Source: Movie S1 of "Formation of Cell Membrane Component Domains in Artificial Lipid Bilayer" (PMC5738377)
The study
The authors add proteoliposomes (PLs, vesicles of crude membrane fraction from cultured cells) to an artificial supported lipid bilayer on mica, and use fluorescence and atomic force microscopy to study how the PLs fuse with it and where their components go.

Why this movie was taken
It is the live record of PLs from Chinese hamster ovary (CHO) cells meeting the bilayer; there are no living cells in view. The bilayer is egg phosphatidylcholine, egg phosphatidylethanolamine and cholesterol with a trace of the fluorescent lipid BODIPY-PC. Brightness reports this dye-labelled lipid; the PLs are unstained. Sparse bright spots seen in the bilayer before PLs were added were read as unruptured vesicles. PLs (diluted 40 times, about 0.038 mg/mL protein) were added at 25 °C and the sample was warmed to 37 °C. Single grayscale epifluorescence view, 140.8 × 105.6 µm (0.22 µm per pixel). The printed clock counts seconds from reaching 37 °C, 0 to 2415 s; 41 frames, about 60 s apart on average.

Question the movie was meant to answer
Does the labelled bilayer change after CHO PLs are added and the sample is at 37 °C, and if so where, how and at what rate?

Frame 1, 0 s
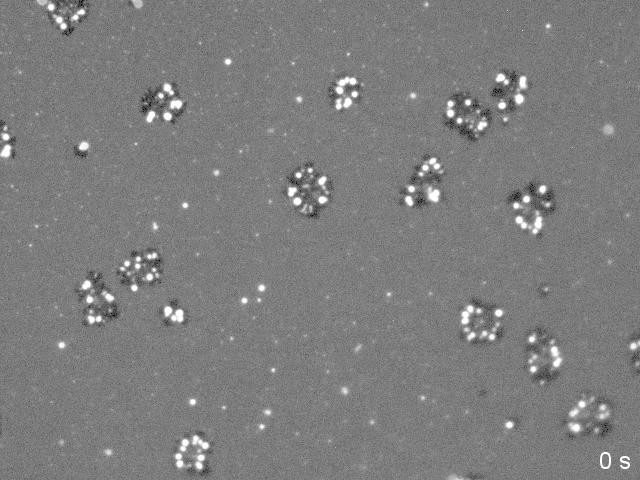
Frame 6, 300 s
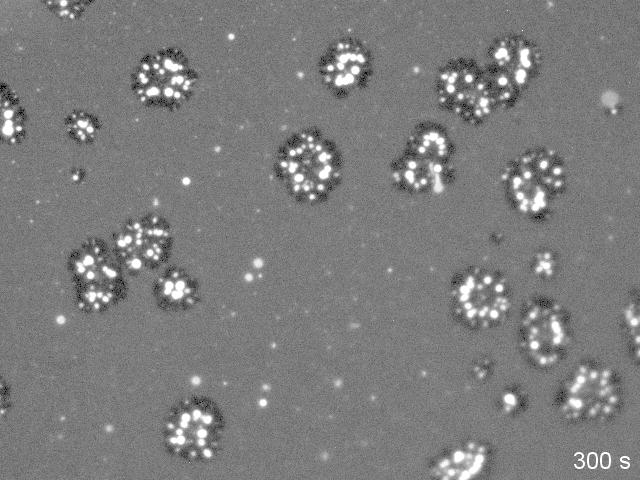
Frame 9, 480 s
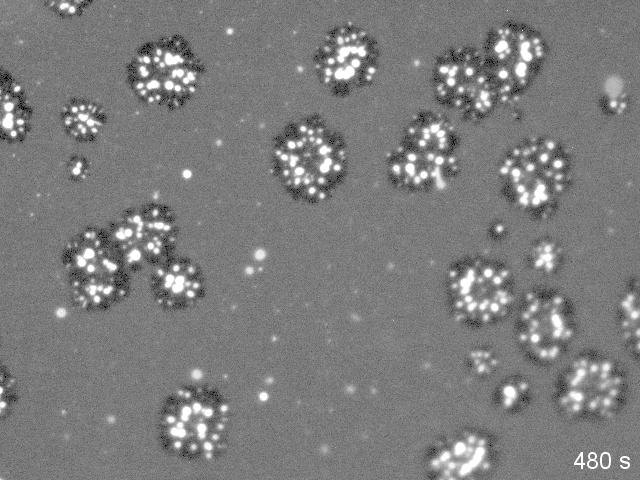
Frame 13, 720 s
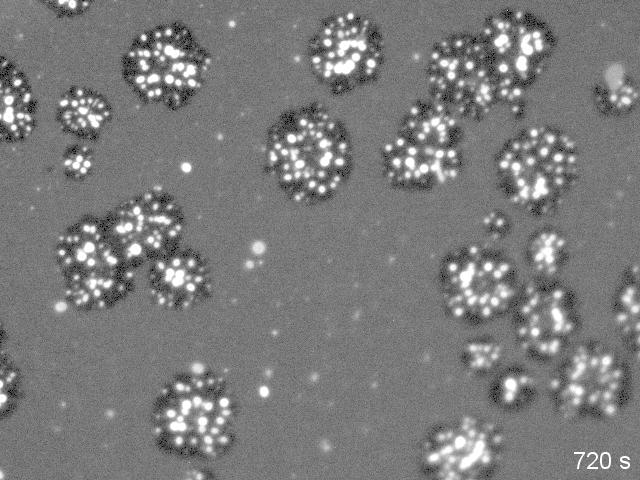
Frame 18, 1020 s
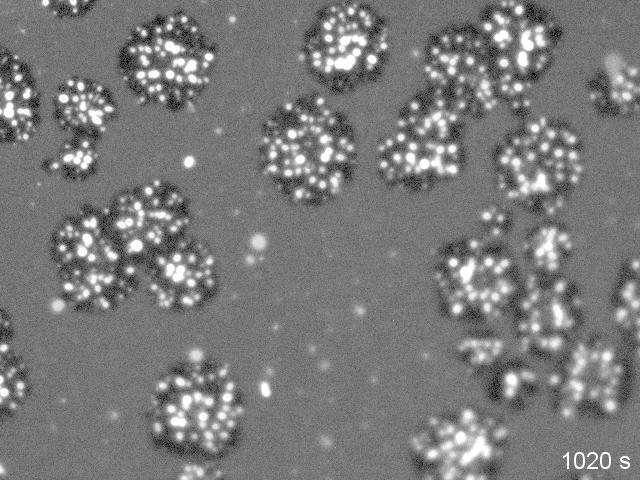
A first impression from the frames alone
Labelled lipid is packed locally behind a sharp front, with the intact sheet still evenly labelled up to the edge. Frames: patches become dye-poor membrane or gaps studded with bright puncta. The intact bilayer shows no obvious bright or dark gradient next to them, and patch-averaged brightness was noted as within about a tenth of the intact bilayer's, though values are clipped. Established: BODIPY-PC normally diffuses and evens out in a fluid bilayer within seconds to minutes. Inference: the labelled sheet is replaced and folded out of plane where it stands, rather than diluted or pushed sideways over long distances. Two processes fit equally well: unlabelled cell membrane displacing the sheet, or the sheet retracting into buds and leaving holes. The background does not say which to expect.

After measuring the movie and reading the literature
Displaced dyed membrane stays as local blebs
As unlabelled cell-membrane patches grow in a dyed artificial membrane, most of the displaced dyed lipid appears to end up in bright blebs on the same patch (brightness within about a fifth of the sheet's in 14 of 15 patches) while the surrounding sheet stays even, which is essentially the squeezing-out that the authors already describe.

An artificial membrane carrying a trace of fluorescent lipid is invaded by unlabelled CHO membrane. The reader noticed that the dyed sheet stays even up to the dark patches, while the patches, studded with bright spots, seem to hold about as much dye as the sheet they replaced. Both hold up, but raw intensities are unavailable, so exact conservation cannot be tested.

My outlines follow the authors' growth curve. Beyond about 1 µm from an edge, the sheet in the sharp frames is flat to under 1% pooled and to about 2% in 11 of 12 patches; 10 of 12 are faintly brighter near the edge. Patch brightness is within 20% of the sheet in 14 of 15 patches at frame 37, and again in 14 of 15 at frame 41. Several small early patches were well above it, and most patches switch from above to below when the display and focus change at frame 38.

The interpretation needs more care. An even sheet does not show that lipid stays local: the front creeps at about 0.01 µm/s and the authors' FRAP shows lipid crossing tens of micrometres in minutes. The dye budget is the real evidence. Nor is lipid folded exactly where it stood. After correcting a 51-pixel drift, newly converted rings darken in 14 of 15 patches and later regain brightness in all 15 (13 of 15 for the next ring), some incompletely, while the oldest core brightens in all 15. Blurring alone reproduces only about a fifth of the refill and dims the core. In the patch viewed closely, blebs stay put and swell, and new ones form behind the front. Inward movement of displaced lipid is my inference; no FRAP or second dye tests it.

The two mechanisms do not fit equally well once the paper is read. AFM shows domains carrying the same protrusions as CHO membrane on bare mica; the sheet does not change at 37 °C without proteoliposomes; dark domains persist after blebs wash off. Displacement by cell membrane is strongly favoured over holes.

The finding is in the source: the authors write that sheet brightness around domains was almost unchanged, infer immiscibility, and say proteoliposomes 'squeezed out' the dyed bilayer as bright blebs. None of the seven figures or the supplement plots a dye budget or bleb loading. Searches found nothing closer; the nearest other paper opened concerns salt-induced tubules. What is left is a modest detail from one movie.

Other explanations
1. Sheet retracting into buds, leaving bare holes. For: it would look the same in this single channel. Against: no change without PLs, cell-membrane protrusions by AFM, dark domains persist after washing. About 7%; local gaps in the low AFM rim are not excluded.
2. Lipid pushed sideways into the sheet and evened out. The flat sheet does NOT exclude it: FRAP refills a spot tens of µm wide in minutes, while one front moved about 0.01 µm/s early on (5.25 to 8.3 µm in six minutes). By my estimate (D of a few µm²/s, read by eye) at most a few percent gradient is expected. The faint positive edge in 10 of 12 patches would fit a small contribution. Against it as the main sink: the patch dye budget. About 5%.
3. Dye mixing or quenching in the PL membrane. Against: sharp edge, undiluted sheet. About 3%.
4. Clipping, rescaling or focus faking the balance. It does bias it (frames 37 to 38 switch sign) and limits the budget to about ±20%, but cannot create dark patches with bright blebs.
5. Drift or defocus faking the dip and refill. Uncorrected analyses were contaminated by drift; the effect survives registration, and blur explains about a fifth of it.

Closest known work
PMC5738377 (the source, opened): same result, stated in words. Left as new: only the per-patch dye budget, the edge bound, and the delayed loading of rings.
PMC9687397 (opened, passages only; nearest other paper opened): supported bilayers with connected tubules made by depositing liposomes in NaCl; same in that labelled lipid is held out of plane in connection with a flat sheet; differs in having no cell membrane, growing front or displacement.
Seen in search only, not opened: PMC8147626 (microdomains in a phosphatidylinositol SLB); PMC9733850 (compressed stacked bilayers buckle and delaminate); PMC5680215 and PMC7074417 (supported plasma membranes from ruptured vesicles). The openings returned do not mention displaced labelled lipid forming blebs. The searches cover only open PMC titles and abstracts.

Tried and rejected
First masks missed bleb-covered areas; replaced by masks that reproduce Fig. 3. First profile script failed. Reading frames 38-41 as a true 7% dye loss: unsafe, because display scale and focus change at frame 38 and clipping rises. Lag and ring analyses without drift correction: rejected once upward drift was found; repeated after registration and per patch with a blur control. Reading the excess brightness as extra lipid drawn from outside: not claimed, since out-of-plane geometry and the dark-level estimate could give it. Blur-matching frame 38 to frame 37: poor fit (residual 14 grey), rough check only. Simulation movie S2: no dye, no bearing.

